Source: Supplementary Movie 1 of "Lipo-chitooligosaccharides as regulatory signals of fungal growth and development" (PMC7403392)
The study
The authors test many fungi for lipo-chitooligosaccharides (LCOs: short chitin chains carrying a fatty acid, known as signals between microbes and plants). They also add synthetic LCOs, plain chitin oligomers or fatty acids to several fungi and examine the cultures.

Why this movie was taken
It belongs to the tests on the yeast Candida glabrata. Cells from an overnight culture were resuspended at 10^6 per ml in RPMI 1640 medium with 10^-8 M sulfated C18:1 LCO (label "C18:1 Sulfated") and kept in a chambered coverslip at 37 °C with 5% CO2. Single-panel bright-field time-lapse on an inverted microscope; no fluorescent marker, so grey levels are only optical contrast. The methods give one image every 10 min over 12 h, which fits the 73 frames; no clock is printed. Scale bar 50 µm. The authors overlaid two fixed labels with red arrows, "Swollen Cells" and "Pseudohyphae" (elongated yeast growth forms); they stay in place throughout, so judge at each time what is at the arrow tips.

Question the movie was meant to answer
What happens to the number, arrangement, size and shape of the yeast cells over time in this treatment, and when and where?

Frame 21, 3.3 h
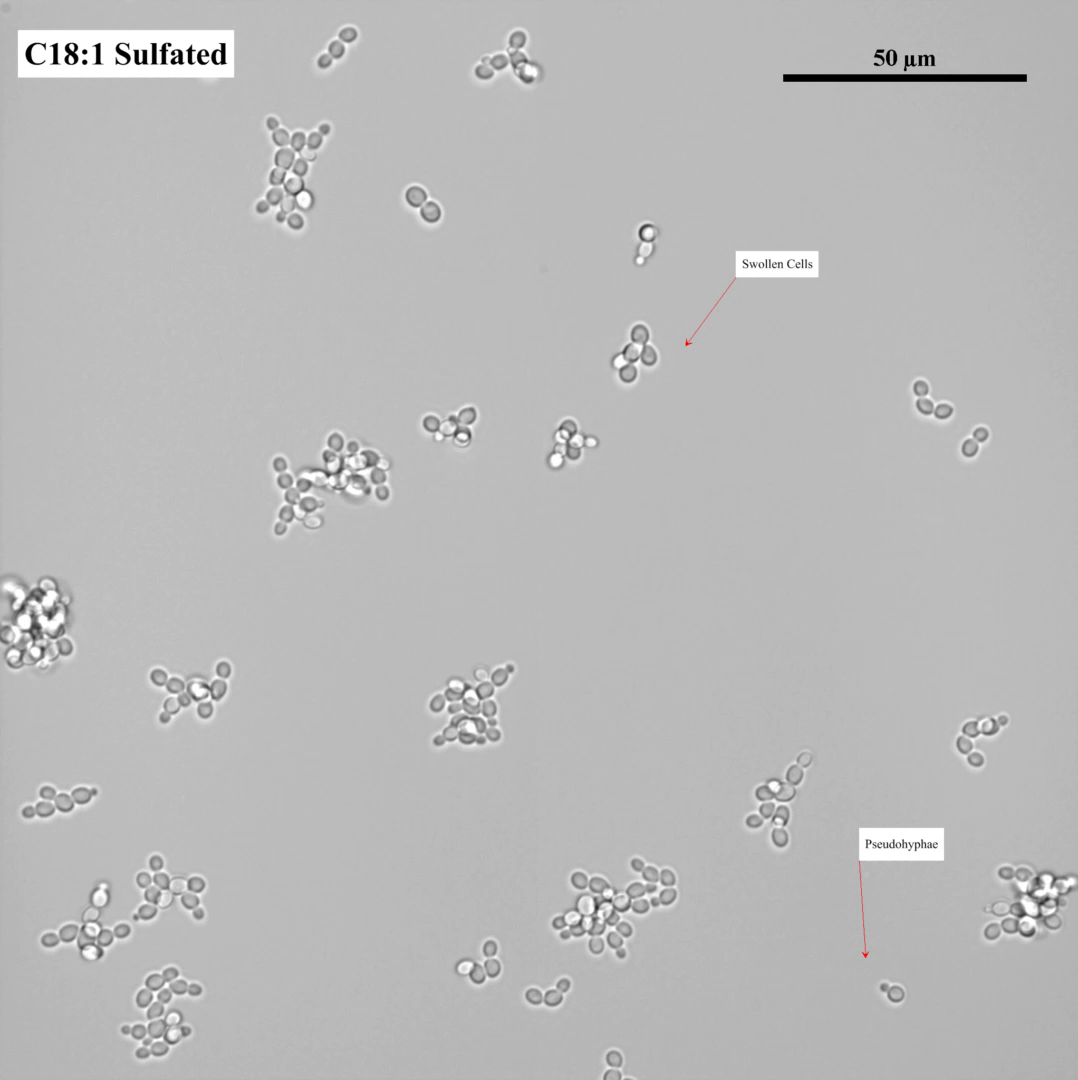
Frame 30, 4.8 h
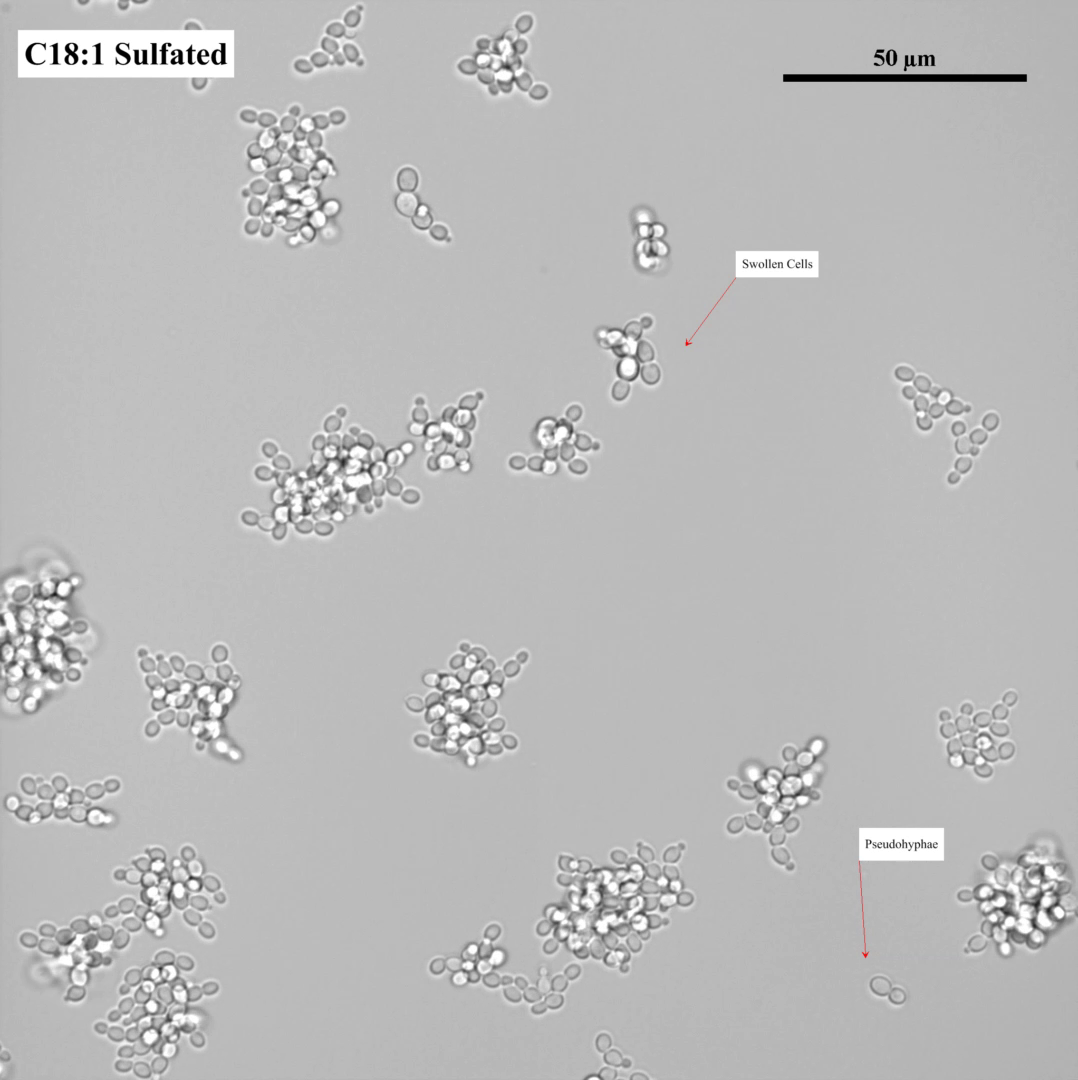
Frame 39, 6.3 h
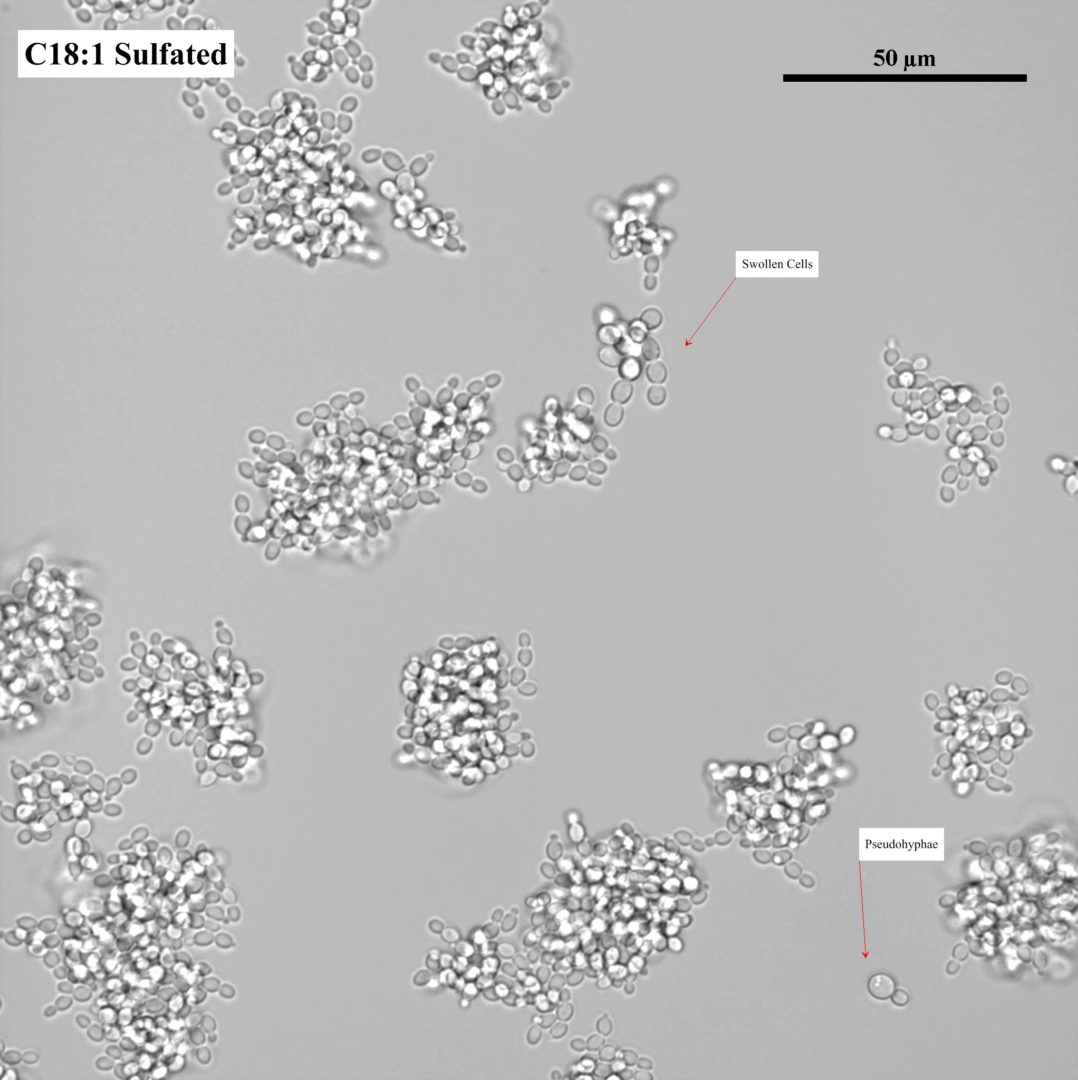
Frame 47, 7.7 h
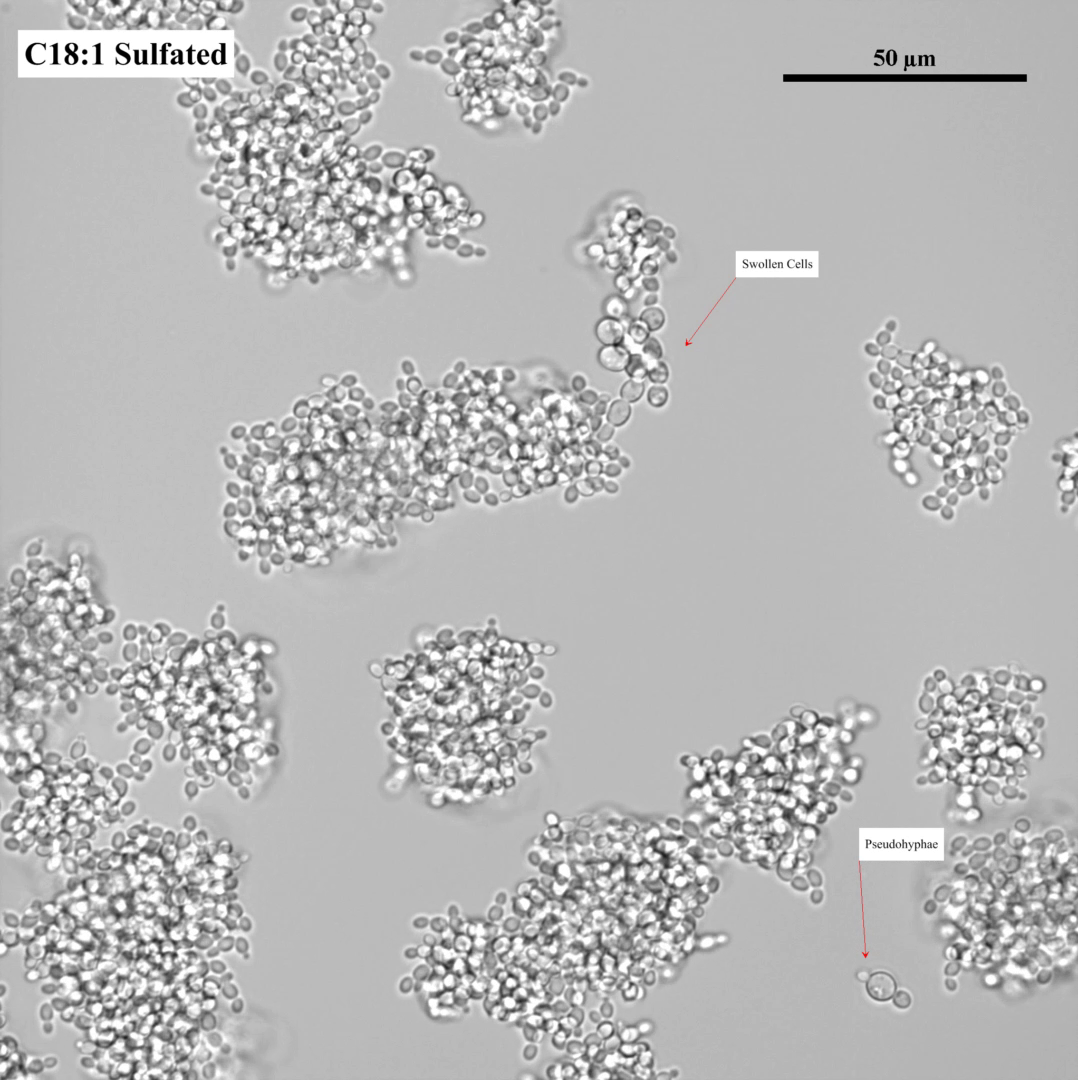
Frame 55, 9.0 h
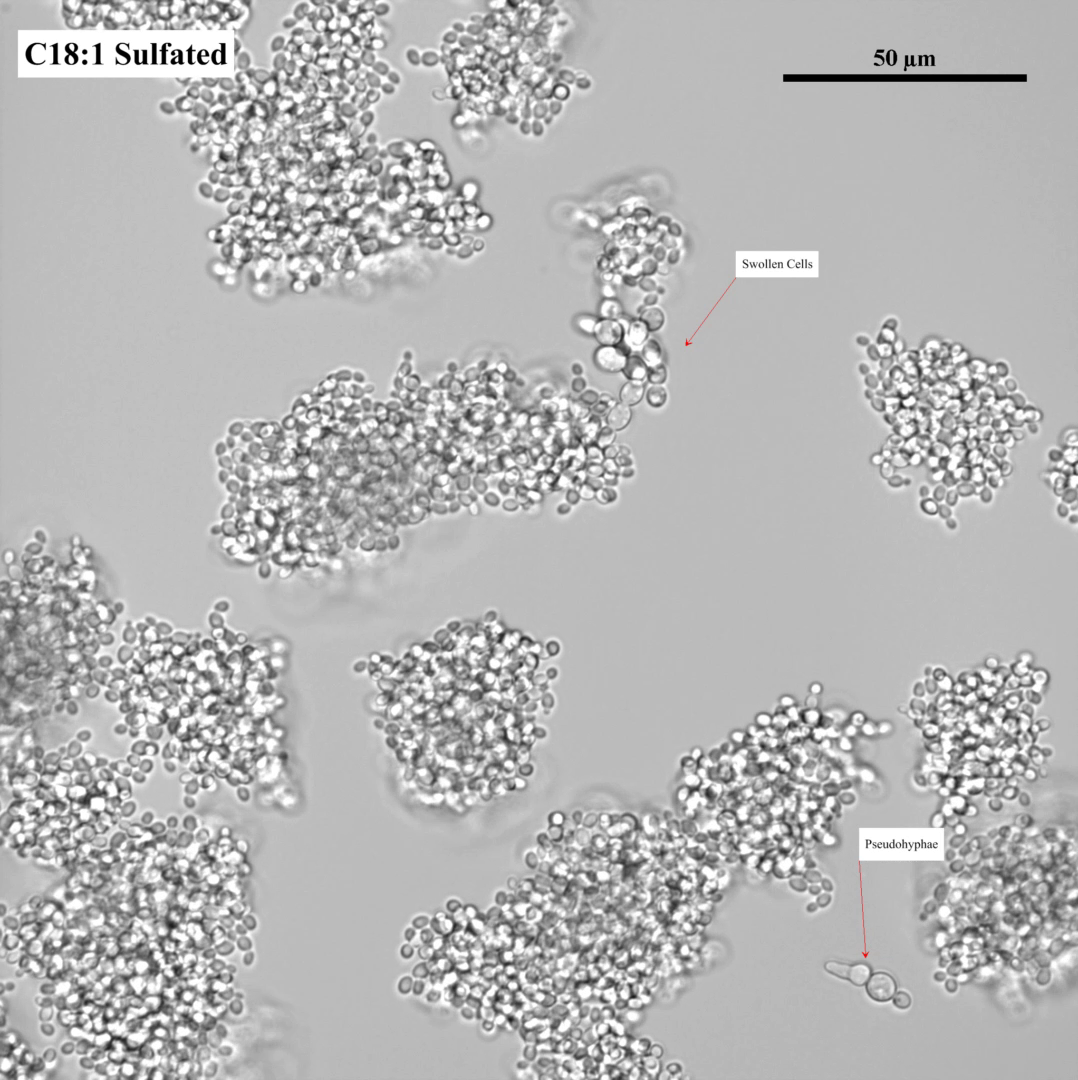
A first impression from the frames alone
One division splits into a mother that stops growing and a daughter that overgrows, as if the daughter took more than her share. Seen: the founder is among the smallest cells at the start. She makes one bud at about 3.3 h, then stays near 3.4 µm, attached and unbudded, for almost 9 h. Her daughter grows past her to about 6 µm and later builds elongated cells. Established: yeast daughters are normally born smaller than their mothers, and cell size often scales with DNA content. Inference: the notes suggest ploidy change or a petite state, but both would have to explain why the two sisters differ so sharply. A faulty division that sent both nuclei (or most of the chromosomes) into the bud would explain the inert mother and the large daughter together. Other options are an aged or damaged founder that kept the damage, or a daughter that alone inherited working mitochondria.

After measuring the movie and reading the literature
A static mother yeast with an overgrown bud
In one lineage in each of two time-lapse movies of the yeast Candida glabrata, a cell made one visible bud and then stopped growing and budding while that bud swelled to more than three times her volume and later produced elongated cells; a stalled division could explain the overgrown bud, but nothing in the images shows where the nuclei went.

Nuclei, septa and untreated cells were not imaged, so the proposed cause cannot be tested here. The observation itself holds. Below the pseudohyphae arrow one small round cell buds at frames 20-21, and the bud's identity is continuous. The founder had grown from 2.74 to 3.6 um, then stays at 3.4-3.8 um to frame 63 and shows no further bud by frame 73. Her daughter reaches 6.5 um by frame 39, nearly six times the founder's volume. The daughter then pauses, makes a bud with an elongated tip at about frame 46, and a second bud at frames 67-68.

A flat mother is normal in budding yeast while the bud grows: 5 of 5 control mothers hold their size. But 5 of 5 also bud again after about 50 min, and daughters are near the mother's volume when they bud in turn (4 of 4). An equally small control founder behaved normally.

When does the split begin? Matched by bud age, the overgrown bud overlaps controls for about 50 min, just when a control mother would re-bud. Afterwards the lone bud, the Movie 2 bud and a third lineage gain 4.0-6.1 um3 per frame, against 1.6-2.5 in five controls. A control's first and second buds together gain 5.5-7.7. The simplest inference is that growth meant for the next bud keeps entering the first, as in a stalled division.

The third lineage, at (425,205), shows that overgrowth does not require a mother without a nucleus: after the bud reached about twice her volume, both cells budded in the same frame. It is one case, and its daughter's timing was near the control range. In Movie 2 the founder stopped beside a smaller daughter, who stopped in turn while the third cell grew to 7 um and made the pseudohypha. A single double-nucleus accident does not cover that; a heritable defect might.

None of this explains why the lone founder never divides again. A faulty nuclear division remains possible for her. The nearest report is the fluconazole trimera, in which cytokinesis fails and one compartment buds; unequal nuclear distribution is also known in C. glabrata, though there both cells budded.

The paper labels swollen cells and counts pseudohyphae; I found no lineage description. What is left is an order of events in two lineages. A nuclear marker and a septum stain, with untreated wells, would decide: two nuclei in the giant and none in the founder would support the first reader; one in each, or an open neck, a stalled division.

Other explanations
(1) Both nuclei or most chromosomes to the bud (first reader), about 20 %. For: one event explains an inert founder and a large, re-budding daughter; C. glabrata shows unequal nuclear distribution after DNA damage. Against: there both cells still budded; in Movie 2 the founder stopped beside a SMALLER daughter (0.73 of her volume), who then stopped too, so one accident is not enough unless the defect is heritable; 425,205 shows size asymmetry with a mother that divides. Not refuted for the lone pair. (2) Failed cytokinesis, trimera-like, with ploidy gain in the last cell: a form of the best explanation, about 25 % of the total. Against: the C. glabrata third bud there was often on the mother, here on the daughter. (3) Aged or damaged founder, about 10 %: the daughter is abnormal too, and a normal equally small founder exists. (4) Daughter alone with good mitochondria, under 5 %: she pauses at 6.5 um from f39 to f46. (5) Long G1 growth or vacuolar swelling of the daughter after a normal division: not excluded; granules appear inside her from about f34. (6) Identity swap or focus artefact: rejected.

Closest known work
Nearest: PMC3958355 (opened). Fluconazole makes Candida species, C. glabrata included, form trimeras: failed cytokinesis, mother-daughter-granddaughter chains with only one granddaughter bud, tetraploid cells after mitotic collapse, larger cells with more DNA. Same: connected chain, older cell not re-budding, large cells. Differs: azole, nuclei imaged, mainly C. albicans; in C. glabrata the third bud was often on the mother. Left as new: frame-by-frame sizes of a static founder beside an overgrowing bud that later makes a pseudohypha, in LCO-treated C. glabrata, two lineages. PMC7773997 (opened): unequal nuclear distribution in C. glabrata under MMS; both cells budded, the mother burst. PMC4429581 (opened): model with bud-only growth in S-G2-M. PMC11630823 (opened): large-budded G2/M arrest and re-entry in S. cerevisiae; no mother/daughter sizes in the passages read. PMC4671653 (search opening only): pseudohyphal growth from septin defects. PMC7403392: source, opened.

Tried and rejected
Mother/bud swap (rejected). Small size or late start as sufficient cause (equally small control was normal). Second bud at f67-68 as the founder's (it sits at the daughter's edge). Rapid growth from the start (rejected: buds overlap controls for about 50 min). My earlier statement that the overgrown bud simply grew at ordinary speed is replaced by the age-matched test: it gains two to three times more per frame than a control daughter, though not more than a control's two buds together. Swollen group near (640,360): large single-file cells, and a pair (655,375)/(655,395) of similar size that both show no clear new bud after about f37, i.e. stopping without overgrowth; overlap prevented measurement. Some crops missed their cells (parts of) and segmentation of touching cells after about f26 in control A and f15 in one Movie 2 group was unusable. Searches for mitosis duration and C. glabrata polyploidy gave nothing closer.

